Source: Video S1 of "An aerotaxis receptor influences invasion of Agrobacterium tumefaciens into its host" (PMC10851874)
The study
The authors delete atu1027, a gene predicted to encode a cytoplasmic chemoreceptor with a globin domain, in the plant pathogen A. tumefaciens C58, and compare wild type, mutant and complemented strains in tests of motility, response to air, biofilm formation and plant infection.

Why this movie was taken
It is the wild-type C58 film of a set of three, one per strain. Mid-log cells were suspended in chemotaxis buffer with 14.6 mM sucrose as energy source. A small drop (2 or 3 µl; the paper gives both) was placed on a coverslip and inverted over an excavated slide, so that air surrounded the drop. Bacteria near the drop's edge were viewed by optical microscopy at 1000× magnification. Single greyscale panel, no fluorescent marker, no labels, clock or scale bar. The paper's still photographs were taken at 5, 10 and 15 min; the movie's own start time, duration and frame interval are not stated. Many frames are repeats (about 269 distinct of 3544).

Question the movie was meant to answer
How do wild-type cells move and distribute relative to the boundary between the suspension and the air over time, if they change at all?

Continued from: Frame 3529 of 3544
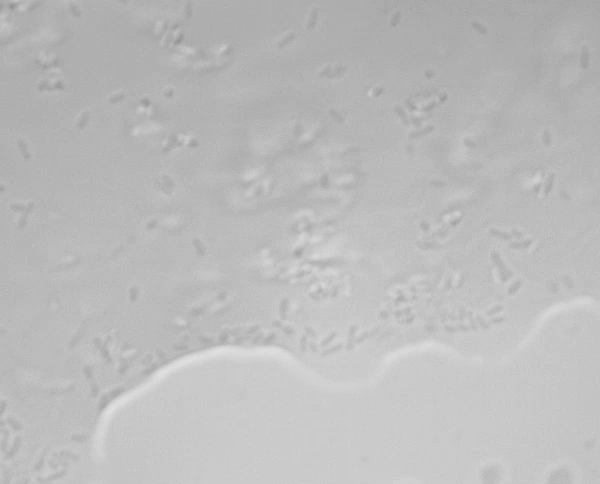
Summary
Wild-type *A. tumefaciens* probably draws down oxygen in the drop by respiration while air resupplies it at the meniscus, so swimmers could steer along a gradient. Neither the gradient nor the signalling is visible here. The movie shows a resident population, largely attached to glass or neighbours, and a mobile one exchanging around it.

At frame 1, clumps and edge groups already exist. A right-hand row follows the rising meniscus briefly around frame 200 and again between 385 and 745, but by 945 its outer stretch has mostly gone. Chains nearly join the fan in the dip to this patch near 1390 and again by 1505; by 1665 the link has broken, while cells crowd behind it, and that patch loosens by 1801. Similar filling and emptying continues to 3529, when the crown and fan hold a fuller but broken line. Large clumps mostly keep their sites, although rods join and leave them and the left-hand rosette loses much of its in-focus core. Smeared cells beside sharp neighbours show movement within single exposures, some along the boundary. Swimming and reversible adhesion probably drive this turnover. Real time is unknown, so no rates follow.

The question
The movie answers this partly. Wild-type cells redistribute continually beside the air, with local gains and losses and no lasting, continuous band. In the strip about one to two and a half cell lengths from the air, the area that cells darken stays near 17–19% throughout the film, so occupancy changes place more than amount. Frames 1 and 3529 show the crown group lengthening, while a short row beside the far right meniscus is reduced to a couple of faint rods. Single rods remain in the liquid throughout, so it is not visibly depleted. Aerotaxis is possible but unproven: most swimming paths are unresolved, focus varies, and adhesion, flow or trapping could crowd cells. In the companion films, the mutant field has few cells beside the air and little exchange, while the complemented field has dense, busy crowds there. That agrees with a role for Atu1027, but each strain is one field with its own edge shape and cell density.

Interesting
1. Retention differs among neighbouring cells: a few isolated rods keep their sites from frame 1 to 3529, others leave quickly, and one behind the dip stays from about 2119 to 2500 before leaving. In other work, contact with a surface begins reversibly and becomes stable when the polar polysaccharide is secreted (PMC4018554), so these cells may be at different stages. Variable retention is fairly certain; its cause is not. Adhesin labelling and an adhesin-deficient mutant would test it.

2. One rod left of the central clump turns near the same site from frame 1 to the end, mostly clockwise as filmed, adding up to about three turns, with stalls and short swings back. Nearby resting rods show no net turning. My confidence is fairly high that the turning is one-way, and moderate that it is one motor-driven, tethered cell: the rod is blurred or crowded in a few stretches and ends a little over a cell length from its start. Fast imaging of wild-type and paralysed-flagella cells would test this.

3. The meniscus barely moves, yet cells repeatedly occupy the same sites beside it. A pinned edge permits evaporation-driven flow, but repeated emptying argues against simple one-way deposition. Recurrence is fairly certain; whether oxygen, flow or surface causes it is not. Tracer beads, non-motile cells, humidified chambers and a nitrogen atmosphere would distinguish these.

